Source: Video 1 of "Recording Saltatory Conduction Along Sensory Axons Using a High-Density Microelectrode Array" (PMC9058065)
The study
The authors culture dorsal root ganglion neurons and their own Schwann cells from embryonic day 15 rats on a chip with 26,400 electrodes, add ascorbic acid to induce myelin, and study electrical activity along axons. Neurons carry channelrhodopsin-2 and are made to fire with 5 ms light pulses every 2 s.

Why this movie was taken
To display averaged extracellular signals across the chip around the firing of a neuron. It is a map of voltage, not a microscope image. Blue is negative potential, red is positive. Many recordings (at least 20 spikes per electrode) are aligned to the cell-body spike and averaged. Single panel; the rectangle is presumably the recording area. The printed clock runs from -1.00 to 10.05 ms, 0.05 ms per frame; 0 is when the cell body shows its action potential. Electrode spacing is about 17.5 µm; no scale bar is seen. The culture age for this movie is not stated.

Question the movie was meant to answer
Where and when do extracellular potentials appear across the array around the time the cell body fires?

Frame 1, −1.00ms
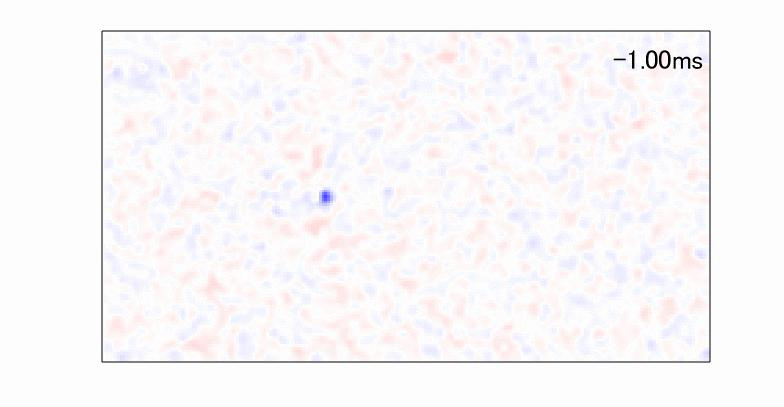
Dorsal root ganglion neurons are sensory cells whose axons carry spikes over long distances, and here they grow with their own Schwann cells, which ascorbic acid induces to wrap axons in myelin. When a stretch of membrane fires, sodium channels open and positive charge rushes in, so the fluid just outside turns negative; neighbouring membrane that supplies the return current makes it positive. In myelinated axons generally, inward current is concentrated at nodes of Ranvier, so a spike advances from node to node, whereas in bare axons it spreads continuously. Channelrhodopsin-2 lets light trigger firing, and averaging at least 20 spikes aligned to the cell body should bring out faint axonal signals locked to that spike. The experiment asks where and in what order they appear.

One millisecond before the cell-body spike, most of the culture shows no organised activity, only weak, patchy positive and negative noise. One compact site left of centre is already clearly negative, so membrane there is probably drawing inward current. It could be an early site on this neuron, such as axon where the spike starts or through which it approaches the soma, or the cell body beginning to depolarise; one frame cannot distinguish these. No path of propagation is visible yet, and myelin itself is not shown.

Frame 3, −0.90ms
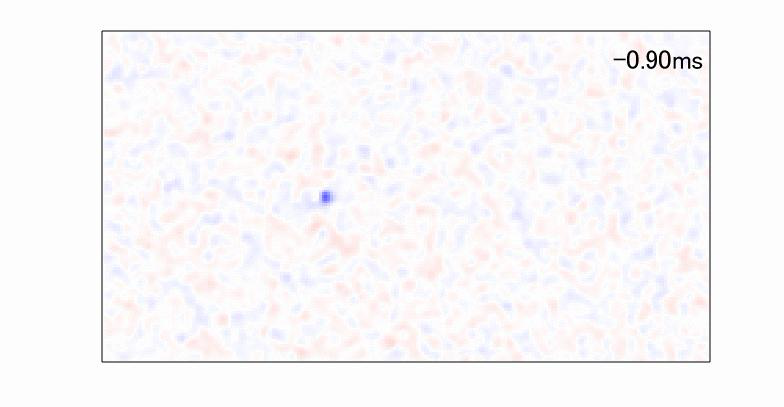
The neuron keeps drawing inward current at the same small site, while the rest of the culture stays electrically quiet. The negative spot holds its position through the full 0.1 ms and weakens at most slightly, whereas the faint patches elsewhere reshuffle without forming a track, as residual noise would.

That stability is informative: in thin bare axons generally, a spike at about 0.2 to 1 m/s would cover 20 to 100 µm in this time, roughly one to six electrodes. A spike sweeping past along bare axon is therefore less likely, and a fixed source is favoured, such as the soma, nearby axon rich in sodium channels, or a node. It is probably part of this neuron, because its signal survives averaging locked to the cell-body spike, though the movie has not yet shown where that soma lies. No neighbouring membrane has visibly been recruited.

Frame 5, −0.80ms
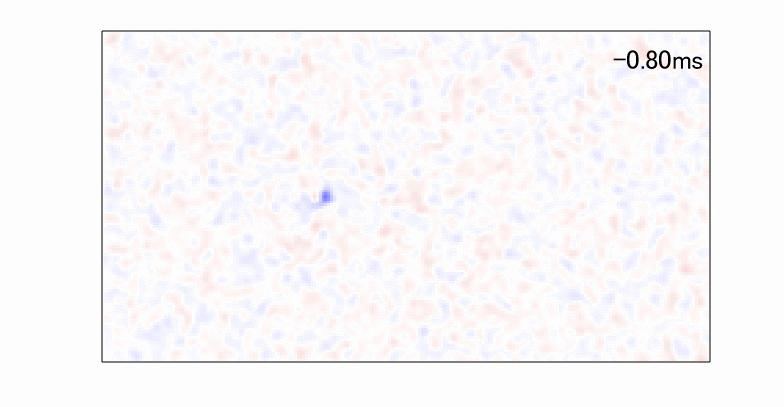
The neuron's early active site is still drawing inward current, but less strongly: the negative spot has paled while staying in place. Because it has now lasted about 0.2 ms, a single electrode glitch or random noise is unlikely, and a slow waning fits a local sodium current, which in neurons generally takes several tenths of a millisecond to rise and fall as channels inactivate and potassium current takes over.

A faint negative fringe lies against the spot on its lower-left side and looks slightly broader now. It was already hinted at in the previous frame, so my remark that no neighbouring membrane was recruited was too firm. The fringe may be adjoining axon or soma beginning to depolarise, but it is barely stronger than the background, and passive current spread would look similar. If it is real recruitment, it should strengthen and move outward. The rest of the culture shows no coherent axonal signal, so conduction over distance is not yet visible.

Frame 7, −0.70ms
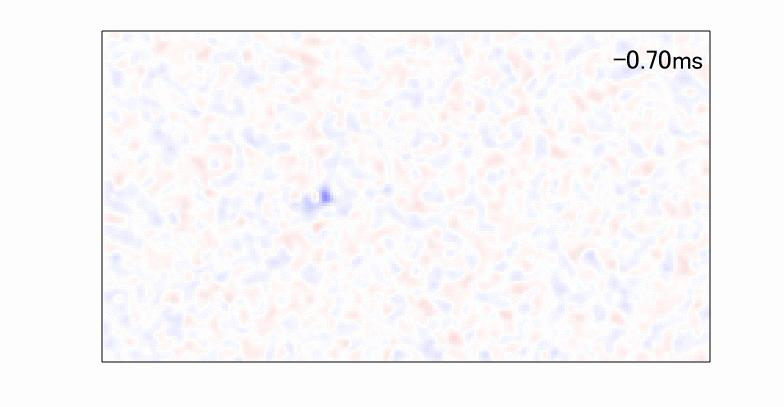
The inward current near the neuron's early site is probably spreading into adjoining membrane. The faint fringe at its lower left has strengthened steadily over 0.1 ms into a distinct negative lobe, while the original site has paled a little further without moving. I set strengthening and outward movement as the test for recruitment. The first now holds, but the lobe has barely moved outward, so this looks like a neighbouring patch growing in place rather than a travelling spike.

If the rectangle is the full array, the lobe lies roughly 100 µm from the first site. Simple volume spread from that fading source should weaken with it, so the opposite trend favours a second source of inward current. It could be the soma depolarising after an excitable stretch of nearby axon, or another piece of axon being charged. Neither is marked, and the lobe remains weak. Elsewhere the culture shows no consistent track, so long-distance conduction is still undetected.

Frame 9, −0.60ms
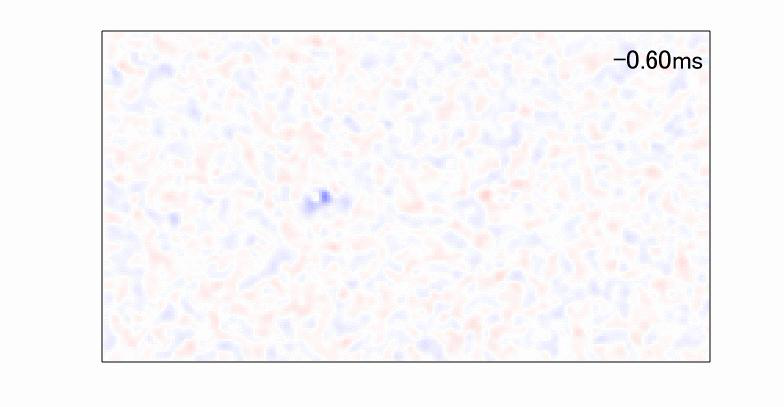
The neuron's inward current keeps shifting from its early site to the membrane at its lower left. That lobe strengthens by roughly another fifth over 0.1 ms and now clearly exceeds the background, while the early site stays fixed and holds nearly steady after its earlier fading. The lobe still grows in place, about 0.1 mm away, so this looks like a second patch of the same cell depolarising slowly and not like a spike already travelling.

A slow rise without a positive phase before it fits membrane being charged toward threshold, such as soma or the axon beside it. By contrast, axonal spikes recorded in other cultured neurons on such arrays usually start with a prominent positive peak, which somatic spikes largely lack (PMC5021702). Which of the two sites is the cell body is not marked here.

A faint negative fringe on the opposite side of the early site does not change beyond noise, so depolarisation spreading both ways is not supported. Nothing elsewhere in the culture stands out from the residual noise, so conduction over distance has not begun.

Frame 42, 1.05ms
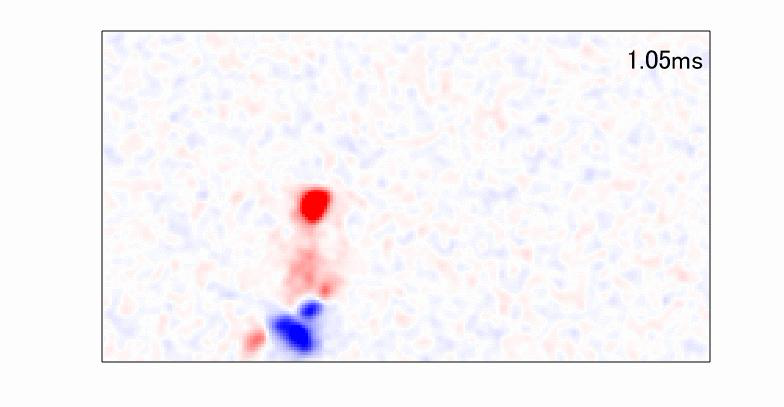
The neuron fires, and its spike starts at the lower-left patch and not at the early site. There the inward current rises steeply from about −0.25 ms, and membrane farther along turns positive from −0.15 ms as it supplies return current. The early site had fallen quiet by then; it turns negative again from about 0 ms and peaks near 0.2 ms, so the spike probably invades it second. By 0.25 ms the active zone has parted in two: one stays around the early site and is replaced by lasting positive current by 0.4 ms, the other travels away along a stem. Clock zero marks the cell body's spike, so the firing patch may be the soma itself; alternatively it is axon close to a soma lying nearer the early site.

Along the stem the spike runs at about 0.7 m/s, if the rectangle is the full array, a speed that shows neither myelin nor its absence. Near 0.9 to 1.0 ms it slows to roughly 0.4 m/s, broadens, and by 1.05 ms separates into two negative zones about 0.7 mm from the soma, with positive current beyond each. This probably marks a branch point, where extra membrane loads the spike; models of unmyelinated sensory axons give the lowest input impedance and smallest spike at the T-junction (PMC4686302). A second fibre in the same bundle remains possible.

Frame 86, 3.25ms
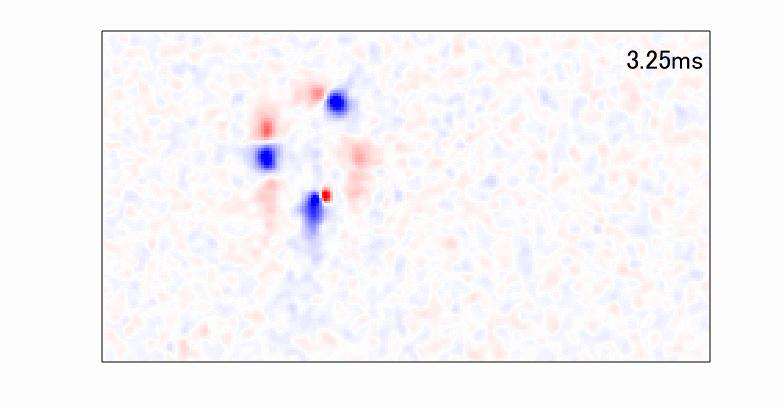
The neuron's one spike has branched repeatedly, and two of its daughters now run in parallel on either side of the soma. From the first split one zone climbed back past the soma on the right. The other broad zone divided again near the border: one limb left the array by about 1.3 ms, another by about 1.7 ms, and a third turned up along the left side from about 1.4 ms. A spike that entered from the same border at about 1.9 ms crossed a corner of the array and left by 2.7 ms; it is probably a departed limb looping back, as it appeared about 0.15 mm and 0.3 ms from the second exit. So at least three branches carry the spike, some beyond the array.

The two parallel spikes advance at about 0.65 m/s (left) and 0.8 m/s (right), if the rectangle is the full array, with the right one now curving inward over the soma. Their smooth advance does not exclude myelin: in the authors' simulation of a myelinated axon, filtering also blends the nodes into one gliding zone.

The firing patch near the soma has swung from positive to a lasting negative from about 2 ms, while the early site beside it has stayed positive since the spike, apart from a dip near 2.1 ms. This stationary dipole is probably slow current between soma and proximal axon during recovery, or a filter rebound.

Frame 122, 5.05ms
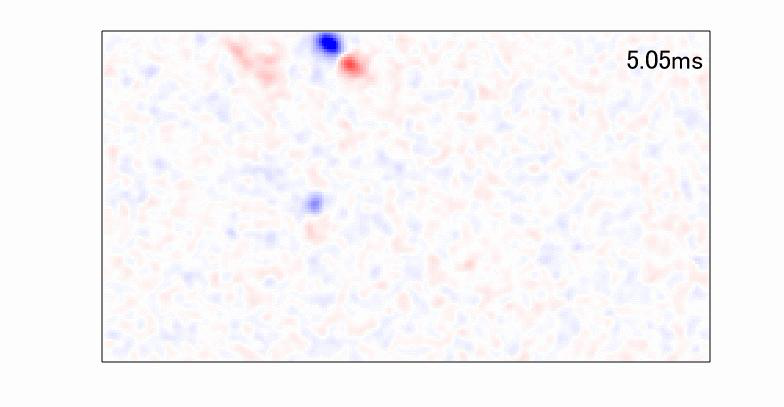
The neuron's two spikes have met, run together and parted again before reaching the border. The right-hand spike crossed above the soma, joined the left-hand spike at about 3.85 to 4.0 ms, and the two advanced as one merged zone. From about 4.25 ms they separated: one bent outward and left the array near 4.85 ms, the other turned the opposite way and left by about 4.6 ms. Both survived, so they did not cancel, as head-on spikes on one axon would. Two branches sharing a bundle, travelling the same way, is the likely reason; because they merged, which branch took which exit is unknown.

The outward-turning spike averaged about 0.55 m/s over its last 1.1 ms in view, if the rectangle is the full array, leaving positive current that fades as that membrane repolarises.

A spike then enters from the same border, its leading positive current visible from about 4.6 ms and inward current from 4.85 ms, heading inward. It appears about 0.2 mm from the inner exit and 0.25 to 0.3 ms later, a distance and delay that fit a short loop of that axon outside the array, although an unseen side branch could also deliver it.

Near the soma, the lasting negative signal has shrunk, and the early site has lost its positive potential and reached about baseline, as expected of a slow recovery or decaying filter rebound.

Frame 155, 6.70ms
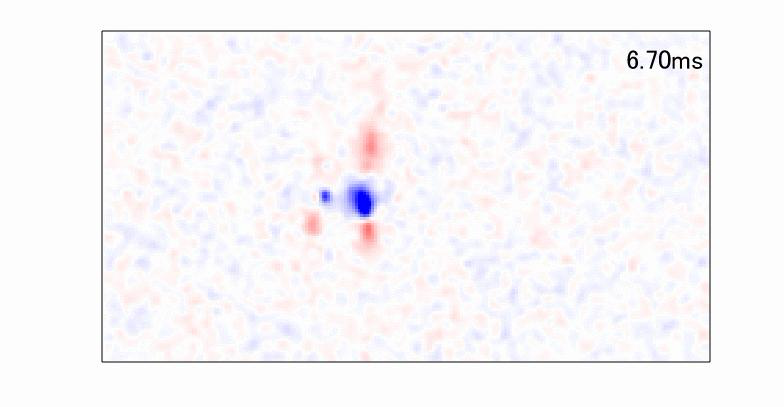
The neuron now carries one clear spike, running from the border back past the soma at a distance of about 0.25 mm. Followed without a gap from its entry at about 4.9 ms, it averages near 0.7 m/s if the rectangle is the full array, and about 0.8 m/s between 6.30 and 6.70 ms. It is therefore the spike that entered, and its speed resembles the earlier branches. Positive return current leads and trails it. Near 6.5 ms its negative zone elongates and the leading current strengthens before both relax, perhaps where axon calibre or contact with the electrodes changes. The advance has no clear stop, but that does not settle whether the axon is myelinated.

Beside the soma, the neuron's early site is negative again, at exactly the place where the recording began, and the patch that fired next to it has turned weakly positive. The pair has thus reversed polarity since 3.25 ms. The reversal built up gradually from about 5.2 ms, while the travelling spike was still far off, and nothing has left it, so neither a second spike nor the passing axon is a likely cause. Slow current between soma and proximal axon fits, but so would a filter's undershoot after a long positive signal.

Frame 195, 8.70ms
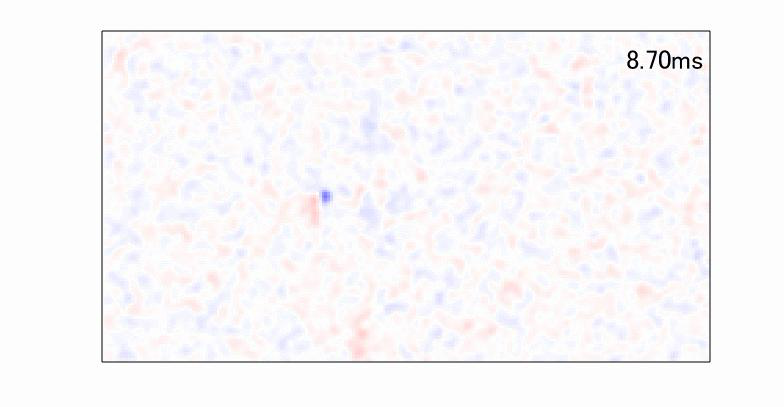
The neuron's last visible spike has run out of the recording area, leaving only recovering axon behind it. From its position beside the soma it continued along a fairly straight course to the opposite border, about 1 mm in 1.4 ms or roughly 0.7 m/s if the rectangle is the full array. Its positive front reached the edge first, near 7.8 ms, then the inward current met the edge at about 8.1 ms and was gone by 8.3 ms. Conduction therefore held to the limit of the array, with no sign of failure or further branching on this stretch.

A positive streak remains on the path and fades first at its inner end and last at the edge, as expected if outward current follows the spike and each stretch of axon repolarises in turn.

Near the soma, the early site stayed negative and its neighbour positive throughout, strongest around 6.7 to 7.6 ms and clearly weaker by 8.70 ms. The pair does not move and no spike leaves it, so slow recovery current between soma and proximal axon, or a filter rebound, remains the best reading.

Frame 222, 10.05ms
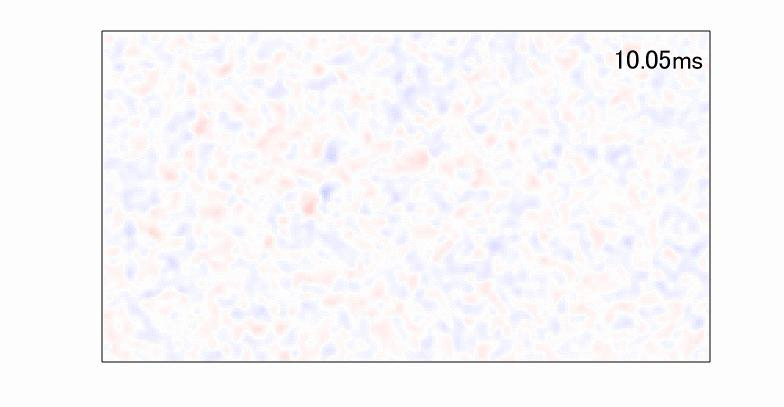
The neuron has almost returned to rest on the array. The positive streak at the border is lost in noise by about 9 ms, so the last recorded stretch of axon has probably repolarised, and no further spike enters or follows a track up to 10.05 ms.

Near the soma, the early site loses most of its remaining negativity by 9.8 ms and then stays barely above background, while its positive neighbour is hardly detectable. The signal decays in place without propagation. DRG cell bodies generally recover over several milliseconds, so slow current between soma and proximal axon fits, but a filter rebound would decay similarly.

Overall, the signals trace one spike that starts beside the soma, runs along a stem, splits at probable branch points, and leaves the array over several branches, some of which probably loop back. Two branches share a stretch of path before parting. The whole response lasts about 8 ms, and no other cell shows a clear locked response, although averaging would hide responses with variable timing. Conduction at roughly 0.55 to 0.8 m/s does not establish myelination.

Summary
A dorsal root ganglion neuron carries a spike as a moving zone of inward sodium current, which makes the fluid outside negative; return current makes membrane ahead and behind positive. From −1.00 ms a small early site is negative and fades while a neighbouring patch, about 0.1 mm away, slowly grows. That patch fires from about −0.25 ms; the spike invades the early site near 0.2 ms and leaves along a stem at about 0.7 m/s. It slows, broadens and splits at about 1.05 ms, 0.7 mm away. Further splits follow: limbs leave the array by 1.3 and 1.7 ms, one probably looping back through a corner (1.9–2.7 ms), while two spikes climb on either side of the soma. These meet at about 3.9 ms, run together, part from 4.25 ms and leave by 4.6 and 4.85 ms. A spike re-enters at 4.85 ms, passes the soma at 6.7 ms and exits at the opposite border by 8.3 ms. Slow signals beside the soma fade by 10.05 ms. Speeds assume the rectangle is the full array, which the matching image map supports.

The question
Largely answered. Potentials appear first beside the soma (−1.00 to 0.25 ms), then along the stem (0.25–1.0 ms), at the branch region (1.05–1.7 ms), in parallel branches (to 3.85 ms), on a shared stretch (3.85–4.25 ms), at the far border (4.6–4.85 ms) and along a returning path (4.85–8.2 ms). The right half of the array stays at noise. The anatomy is inferred: neither soma nor axons are marked here, paths outside the array are invisible, and which spike took which exit after the meeting is unknown. The paired stained image (Supplementary Movie 2) follows the same spike and shows cell bodies near the start, but alignment is too coarse to choose one or to say whether this axon is wrapped. Averaging hides responses with variable timing. Speeds of 0.55–0.8 m/s do not show myelination; a model of a thin unmyelinated sensory axon gives 0.54 m/s (PMC4686302).

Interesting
First, the spike slows from about 0.7 to 0.4 m/s and broadens where it splits. A branch point probably loads it with extra membrane, risking failure. I am moderately confident. Tracing the axon by microscopy, then firing the neuron at rising rates, would show whether spikes fail there, and in which branch.

Second, two spikes of one neuron converge, travel together for about 0.3 ms and part, both surviving. Branches sharing a bundle would explain this. One then probably loops outside and returns within 0.25 mm of the soma. I am sure of the meeting, moderately confident of the loop. Filling the neuron with dye, or cutting one branch by laser before the meeting, would show which spike continues where.

Third, the early site is negative before the spike, positive from about 0.4 to 4.9 ms, then negative again, with its neighbour nearly opposite from about 2 ms. The early signal could be a trigger zone, a slow charging current or channelrhodopsin current; the later ones, slow soma–axon current or a filter rebound. The passing axon is unlikely, since the late negativity began well before it arrived. Comparing spontaneous with light-evoked spikes, changing filters and patch-clamping the soma would separate these.

